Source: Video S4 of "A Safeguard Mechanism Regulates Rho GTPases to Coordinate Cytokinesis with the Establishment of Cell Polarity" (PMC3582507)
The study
The authors examine Gps1, a protein found at the bud neck (the cell division site) of Saccharomyces cerevisiae, and test whether it affects the Rho GTPases Rho1 and Cdc42 during and after cytokinesis. They compare wild-type cells with cells lacking the GPS1 gene.

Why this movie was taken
It is the wild-type control for GFP-Cdc42 localization; a companion movie shows gps1Δ cells. Living cells express GFP-Cdc42 (the polarity GTPase, from its endogenous promoter) and Myo1-3Cherry (myosin II, a marker of the actomyosin ring at the bud neck). Three panels show the same field: left, phase contrast; middle, Myo1-3Cherry; right, GFP-Cdc42. Both fluorescence channels are displayed in grey. One representative cell is meant to be followed, but neighbouring cells are also in view. The file has 25 frames; no clock or scale bar is visible in the frames supplied, and the frame interval is not stated.

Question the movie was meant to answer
Where is Cdc42 in a wild-type cell over time, relative to the actomyosin ring and the division site?

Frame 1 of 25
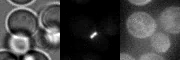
A large-budded yeast cell is nearing the end of its cycle, with its actomyosin ring still assembled at the bud neck and its Cdc42 not yet committed to one site. Myo1-3Cherry forms a short bar exactly between the large mother and its smaller bud, as expected of a ring seen edge-on. The bar still has clear width, so constriction has either not begun or not gone far; one frame cannot say which.

In budding yeast, the myosin ring normally constricts after mitotic exit while a chitin septum is built behind it, a step that depends on Rho1. Cdc42 directs actin and secretion to growth sites: first the new bud, later, in many studies, the neck region around cytokinesis, and then the next bud site. Two exchange factors are known to switch it on, Bud3 soon after division in haploids and Cdc24 later in G1 (PMC7328677). Haploid cells usually bud beside the old division site but not within it, so something must keep Cdc42 from being reactivated there; the GTPase-activating protein Rga1 is one known inhibitor (PMC7328677).

Here GFP-Cdc42 fills mother and bud fairly evenly, with no convincing band at the neck or cap at the bud tip, which suggests that polarized bud growth has ended. The reporter shows total Cdc42, not its active form. The test is where Cdc42 gathers once the ring disappears.

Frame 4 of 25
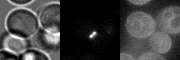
The actomyosin ring is holding at the bud neck without measurable constriction, so the cell is probably still waiting for the mitotic exit signal. Myo1-3Cherry keeps about the same span and now resolves more clearly into two end spots, the pattern expected where the line of sight runs along the two edges of a side-on ring. A closing ring should pull those spots together into one.

Cdc42 remains spread through mother and bud, with no neck band or cortical cap. That fits a pause between polarized bud growth and cytokinesis, although a small active pool could be hidden in the total. In the right-hand neighbour, GFP-Cdc42 now outlines a dark round compartment, probably a vacuole; Cdc42 is known to sit on internal membranes, but a focus shift could also have revealed it.

The small, phase-bright cell shifting below the mother is probably a neighbour out of focus, because neither the Myo1 ring nor the GFP-labelled bud lies there.

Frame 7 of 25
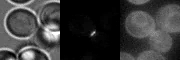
The cell has now left its pause and entered cytokinesis: its actomyosin ring is constricting, and Cdc42 is starting to collect at the division site. The Myo1 ring dims in every step, to less than half of its earlier signal, but keeps its width and its two-spot form at first. The narrowing comes almost entirely in the last step, when the bar loses about a quarter of its length and the two spots merge. Constricting yeast rings are known to disassemble as they close (PMC4884668), and loss of myosin may even begin slightly ahead of visible narrowing here. Bleaching or a small focus change may add to the dimming, but neither easily explains a shorter ring.

As the ring narrows, GFP-Cdc42 becomes modestly brighter in a patch around the neck, on both the mother and bud sides. This probably reflects secretion being redirected to the neck to supply membrane and septum-building enzymes. The signal is faint and recent, so it needs to persist, and it does not show that this Cdc42 is active.

The small cell below the mother has gone while the labelled mother and bud remain, confirming that it was a loose neighbour.

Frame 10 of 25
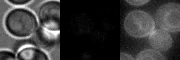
The cell has finished contracting its actomyosin ring, and Cdc42 is now concentrated where the ring had been. The short Myo1 bar drops to a faint smudge within one frame and is then undetectable, so a long hold ended in fast closure and disassembly. A focus shift is unlikely, because Cdc42 sharpens at the neck at the same time.

The earlier Cdc42 patch has persisted and tightened into a short line across the neck, crispest one frame ago and slightly broader now. The mother and daughter plasma membranes probably now face each other there, with the septum forming between them. Two stacked membranes would raise the signal by themselves, but continued vesicle delivery to the neck probably adds Cdc42 too. The line outlasts myosin, so Cdc42 does not need a visible ring to stay there.

This is still total Cdc42: inhibitors could be keeping it inactive at the old site. No separate cap marks a new bud site yet.

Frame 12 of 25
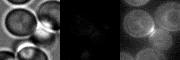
The mother is now gathering Cdc42 on her own cortex at and just beside the old neck, probably testing her next bud site. GFP-Cdc42 first spreads from the neck as a thin arc along one flank of the mother's cortex, then condenses within one frame into a brighter crescent, approaching three times the level inside the mother. A weaker band remains on the daughter side, with a narrow darker gap between them, so the single line has resolved into two unequal membrane pools. Doubled membrane alone cannot explain this asymmetry. In other work on haploid yeast, this first polarization soon after cytokinesis depends mainly on the exchange factor Bud3, part of the landmark left at the neck, and mothers pass through this phase faster than daughters (PMC7328677).

The cells are not visibly pulling apart: the two Cdc42 bands keep the same close spacing and the daughter stays in place. In phase contrast the mother–daughter junction brightens abruptly, but this probably reflects a tilt or a change in the daughter's depth, so it does not show that the septum has split.

The crescent still reaches the neck margin, so exclusion from the division site itself is unresolved. No new Myo1 ring is visible there yet.

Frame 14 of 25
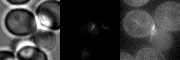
The mother has now committed to a new bud site beside her old neck: myosin is assembling where her Cdc42 cap settled. The GFP-Cdc42 crescent shifts over two steps away from the neck along her flank, becoming more compact and somewhat dimmer. A fainter set of closely spaced lines stays behind at the neck, probably the apposed mother and daughter membranes. The daughter has not moved, so the shift is unlikely to be rotation of the pair alone. The strongest pool is thus adjacent to the old division site rather than centred on it, though total Cdc42 is still present there.

Myo1 reappears faintly one frame ago, with a tail toward the neck, and is now a brighter spot overlapping the crescent. Its centre lies nearly one old-ring diameter from where the old ring closed, so it is beside the old site and not inside it. The order, Cdc42 first and Myo1 after, matches known budding, in which polarized Cdc42 brings new septins next to the old ring (PMC10617600) and septins recruit Myo1. No bud is clearly visible yet. A second Myo1 spot, near the right-hand neighbour's margin, probably belongs to that cell.

In phase contrast the bright patch over the daughter has vanished and her GFP-Cdc42 is slightly dimmer, so she has probably tilted or shifted in focus.

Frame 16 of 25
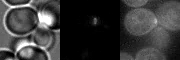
The mother is organizing her new myosin into a small ring at the next bud site, as she appears to turn against or come free of her daughter. Myo1 changes from a compact spot into a short bar lying along the cortex, with hints of two spots, as expected of a small ring seen edge-on. Its total signal hardly changes, so the gain is mainly in shape; the bar is already only slightly shorter than the old ring was. Septins probably anchor it, and it should wait for the next cytokinesis rather than constrict now.

GFP-Cdc42 stays with Myo1 as a compact cap, weaker than before, and the mother's outline tapers toward it. That fits actin-guided secretion beginning bud emergence, but no separate bud is resolved. Cap and myosin change position together relative to the mother's centre, mostly in one step, so she probably rotated rather than choosing another site.

In that same step the closely spaced Cdc42 lines at the old neck vanish and a Cdc42-poor gap opens between mother and daughter, while the daughter dims and blurs. Septum splitting could release the pair so suddenly, and would end the overlap of the two membranes; a tilt out of focus would look similar. The abruptness therefore argues against reading this loss as gradual clearance of Cdc42, and exclusion is not proven.

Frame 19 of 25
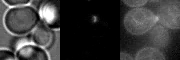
The mother is now beginning to push out a new bud. Her Cdc42 advances with the growing tip while her myosin ring stays behind at the base. The GFP-Cdc42 crescent first thickens, then, in the last frame, becomes a small pointed cap projecting beyond her rounded outline. Cdc42 and Myo1 had almost overlapped until then; now the brightest Cdc42 lies clearly outside the short two-spot Myo1 bar. Rotation alone would carry both together, so this separation is the best sign of real outgrowth. Phase contrast adds a small dark wedge at the same place, but the dark fringe of an out-of-focus neighbour makes that weaker evidence.

Cdc42 probably keeps actin cables and vesicle delivery aimed at the tip, while septins hold Myo1 at the new neck. The ring shows no sustained shortening, as expected long before the next cytokinesis.

No Cdc42 band returns along the mother–daughter contact, even when the daughter's outline briefly sharpens. This strengthens the case that the old site has lost its enrichment, although a weak or out-of-focus pool remains possible. The daughter shows no cap or ring of her own, but she is dimmer and less sharp than before.

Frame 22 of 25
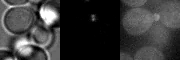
The mother's outgrowth has become a true bud, with a rounded body, a ring-marked neck narrower than the body, and more Cdc42 than the mother. GFP-Cdc42 changes from a pointed cap to a blunt knob and then fills a small round bud, about a quarter of the mother's width, that stays brighter than she is. Cdc42 is not yet evenly spread: the outer half of the bud remains about a fifth brighter than the half nearest the neck, so growth is probably still aimed at the tip. In so small a bud, blur prevents separating a membrane rim from the interior.

The brightest Cdc42 moves steadily farther from Myo1, frame by frame, which measures the bud lengthening. Vesicle delivery is probably still concentrating Cdc42 there, while septins at the neck may help retain it. The excess over the mother has already begun to fall, as expected if new volume and surface dilute the first pool.

Myo1 remains at the base, where two spots resolve without coming closer together, so the ring marks the new neck and is not constricting. It dims noticeably at constant width, probably from bleaching or focus.

No Cdc42 band reappears at the mother–daughter contact. However, the focal plane has shifted enough to erase the mother's cortical outline, so this absence adds little to the case for exclusion from the old site.

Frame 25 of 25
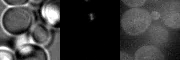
The new bud keeps growing while its myosin ring stays parked at the neck, so the mother ends the movie well into her next cycle. The bud becomes about a fifth wider and rounder, and GFP-Cdc42 in it falls from about 1.6 to 1.3 times the mother's level, with no distinct tip cap and little difference left between its outer and neck-side halves. The mother's own level holds steady, so ordinary bleaching is a poor explanation. The growing volume and surface probably dilute the early concentrated pool, and growth may be becoming less tip-focused, though focus could also flatten the contrast. Myo1 remains a short bar that tilts slightly and goes on dimming without steadily shortening, so fading myosin signal by itself does not mean that a ring is closing.

The daughter still shows no cap or ring, consistent with a longer G1, but she is too dim and blurred to exclude a weak one.

Over the movie, Cdc42 gathered at the neck as the ring closed, outlasted it, then concentrated beside the old site before Myo1 reappeared and the bud emerged. No enrichment visibly returned at the old neck, as expected if wild-type cells prevent repolarization there. Total GFP-Cdc42 cannot show whether the earlier neck pool was inactive, or whether Gps1 is responsible; that needs an activity reporter and the gps1Δ comparison.

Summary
Budding yeast uses Cdc42 to choose where the cortex grows and a myosin ring to help divide the cell, and here one mother passes from one task to the next. The frame interval is not given, so times are frame numbers. In frames 1–4 Myo1 holds as a full ring at the neck while GFP-Cdc42 is spread through mother and bud. The ring then dims, narrows by frame 7 and is gone within another two frames, while Cdc42 gathers at the neck, probably with secretion that builds membrane and septum. By frame 10 Cdc42 remains as a line across the division site without myosin. In frames 11–14 the mother's pool becomes a crescent and moves beside the old neck, where new Myo1 appears in frames 13–14, probably recruited by septins. At frame 15 the mother turns, the neck pool vanishes in one step and a gap opens toward the daughter, possibly because the septum splits. From frame 19 Cdc42 leads an emerging bud while Myo1 stays at its base. By frame 25 the bud is round, its Cdc42 enrichment is weaker, and its ring remains unconstricted. The daughter never visibly polarizes, but she is out of focus from about frame 15.

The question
The movie answers the localization question clearly for the mother, but only partly for exclusion from the old division site. Cdc42 is diffuse while the ring is intact (frames 1–4), joins it at the neck during constriction (frame 7) and outlasts it there (frame 10). It then concentrates next to the old site, with weaker signal still at the neck (frame 14), and marks the new bud (frames 19–25). The new myosin centre lies nearly one old-ring diameter from the old one at frame 14. In the companion gps1Δ movie Cdc42 also gathers at the neck as the ring closes, but new Myo1 first appears only about a third of a ring diameter from the old centre (its frames 12–13), within the old ring's footprint. That fits loss of protection at the old site, and other work describes Gps1 as a scaffold for inhibitors of Cdc42 there (PMC7328677). It is one cell per strain, so only suggestive. Focus changes and the sudden turn at frame 15 could hide a weak pool at the old neck, and total GFP-Cdc42 does not report activity.

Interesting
The mother's Cdc42 crescent first touches the neck margin, then lies farther along her flank (frames 12–14). The cluster may travel away from an inhibited zone, or one cluster may fade as another wins. In other work, active Cdc42 fluctuates around the old septin ring before the axis settles in G1 (PMC7328677). The daughter stays in place over these frames, so confidence in a true shift is moderate. Fast three-dimensional imaging with a septin or bud-scar marker and an active-Cdc42 reporter would separate these.

After closure, the neck line resolves into unequal pools, stronger on the mother's side (frames 11–12). Mothers may recover polarity competence sooner than daughters, whose first G1 phase is known to last longer (PMC7328677). Confidence is low to moderate, because the daughter tilted or left focus. Z-stacks of many pairs, followed until daughters bud, would test this.

GFP-Cdc42 faintly outlines rounded compartments inside cells, including the mother (frames 7 and 19). These are probably vacuoles or the nuclear envelope, both of which are known to carry Cdc42 (PMC12900338), and could hold a membrane reserve or serve a reported role in vacuole fusion. Confidence is moderate for membrane association and low for function. Vacuole and nuclear markers would test identity; photobleaching and loss of the extractor Rdi1 would test exchange.

